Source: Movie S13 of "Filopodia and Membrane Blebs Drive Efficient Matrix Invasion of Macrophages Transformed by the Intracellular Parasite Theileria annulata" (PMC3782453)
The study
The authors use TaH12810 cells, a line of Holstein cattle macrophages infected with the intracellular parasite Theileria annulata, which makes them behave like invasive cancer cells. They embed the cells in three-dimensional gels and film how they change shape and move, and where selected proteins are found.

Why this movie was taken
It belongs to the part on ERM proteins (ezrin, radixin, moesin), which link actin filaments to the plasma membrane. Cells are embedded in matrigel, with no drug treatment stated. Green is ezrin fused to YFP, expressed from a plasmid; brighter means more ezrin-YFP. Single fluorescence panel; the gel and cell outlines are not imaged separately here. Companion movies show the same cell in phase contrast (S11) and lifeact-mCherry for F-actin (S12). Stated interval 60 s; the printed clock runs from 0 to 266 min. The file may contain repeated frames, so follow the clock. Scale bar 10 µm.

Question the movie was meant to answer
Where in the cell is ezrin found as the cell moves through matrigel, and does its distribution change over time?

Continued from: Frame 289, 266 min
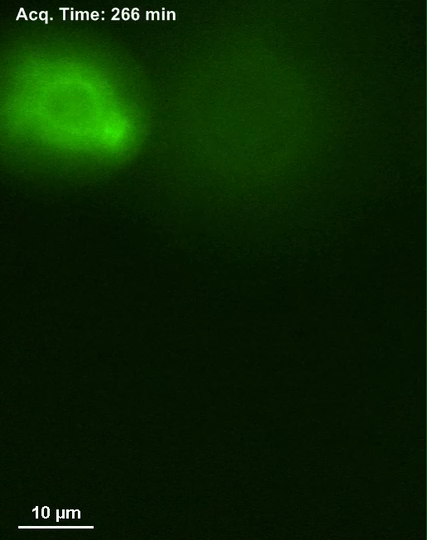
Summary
Ezrin ties cortical actin to the plasma membrane, so a contractile cortex can deform the cell while protrusions reshape its front. From 0 to 16 min, the transformed macrophage kept a ragged lobe at one end and a brighter ezrin-YFP rim at the other, where short-lived, bleb-like bulges came and went with little displacement. By 41 min the body was smoother and rounder. The lobe withdrew over 71–101 min, while ezrin-bearing tufts spread around the surface. The cell elongated by 121 min and split into two daughters by 131 min, with bright ezrin along their shared boundary. One daughter rounded by 156 min and pushed out a new lobe by 166 min, opposite a smooth, ezrin-rich margin. From 186 min it advanced modestly. Between 231 and 266 min its rear compartment shrank into a bright knob and nearly merged with the body, probably through cortical contraction squeezing contents forward. Companion phase contrast shows the gel staying still and the rear truly shrinking, while the sister moved off the other way.

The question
The movie largely answers this. Ezrin occupies the cortex, surface projections and a cytosolic pool, and its distribution changes. The cortical rim is strongest opposite the lobe at 0 min and still at 41 min, more even by 71 min, and spread around a fringed surface by 101 min. Ezrin then marks the daughters' boundary at 131 min and the daughter's rear and sister-facing rim at 211 min. It is concentrated in a trailing knob at 246 min and a cap at 266 min. Enrichment at the rear during movement is clearest from 236 min. Ezrin is not excluded from the front, but defocus hides its rim. The companion actin recording shows the opposite bias: F-actin is about four times brighter in the mother's lobe than at her ezrin-rich pole, which identifies the lobe as an actin-rich protrusion. Without a membrane marker, crumpled membrane cannot be separated from new recruitment, and this is one lineage.

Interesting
1. The daughter's lobe forms on the same side as the mother's, in nearly the same place, where a small tuft left from the mother's lobe persists through division. The remnant may keep adhesions or polarity cues, or the mother may have left softened or proteolysed matrix. Phase contrast also shows a faint line in the gel behind the ezrin-rich pole, perhaps an older track. The match is visible, but its cause is a guess. Imaging labelled matrix and adhesions through division, with and without protease inhibitors, would test this.

2. Bulges recur at the ezrin-rich pole, sometimes at almost the same patch (12–14 min). Phase contrast shows them as smooth, round swellings, so I am fairly confident these are blebs. High tension may outweigh strong membrane attachment, or ezrin may be recruited during repair. In endothelial cells, blocking the kinases that activate ezrin-family proteins reduces blebbing (PMC11378911), so strong attachment and blebbing need not be opposites. Faster imaging with a membrane marker, plus myosin inhibition and phosphomimetic ezrin, would separate these.

3. A dim centre appears in the front lobe by 216 min, but the nucleus probably follows later. Actin shows a similar dim core then, and the body keeps its darker, nucleus-like side until 226 min. That side disappears by 231 min as the rear shrinks, so nuclear passage may release the rear to empty; confidence is moderate. Three-dimensional imaging with DNA and parasite markers would time it and show whether the schizont travels with it.

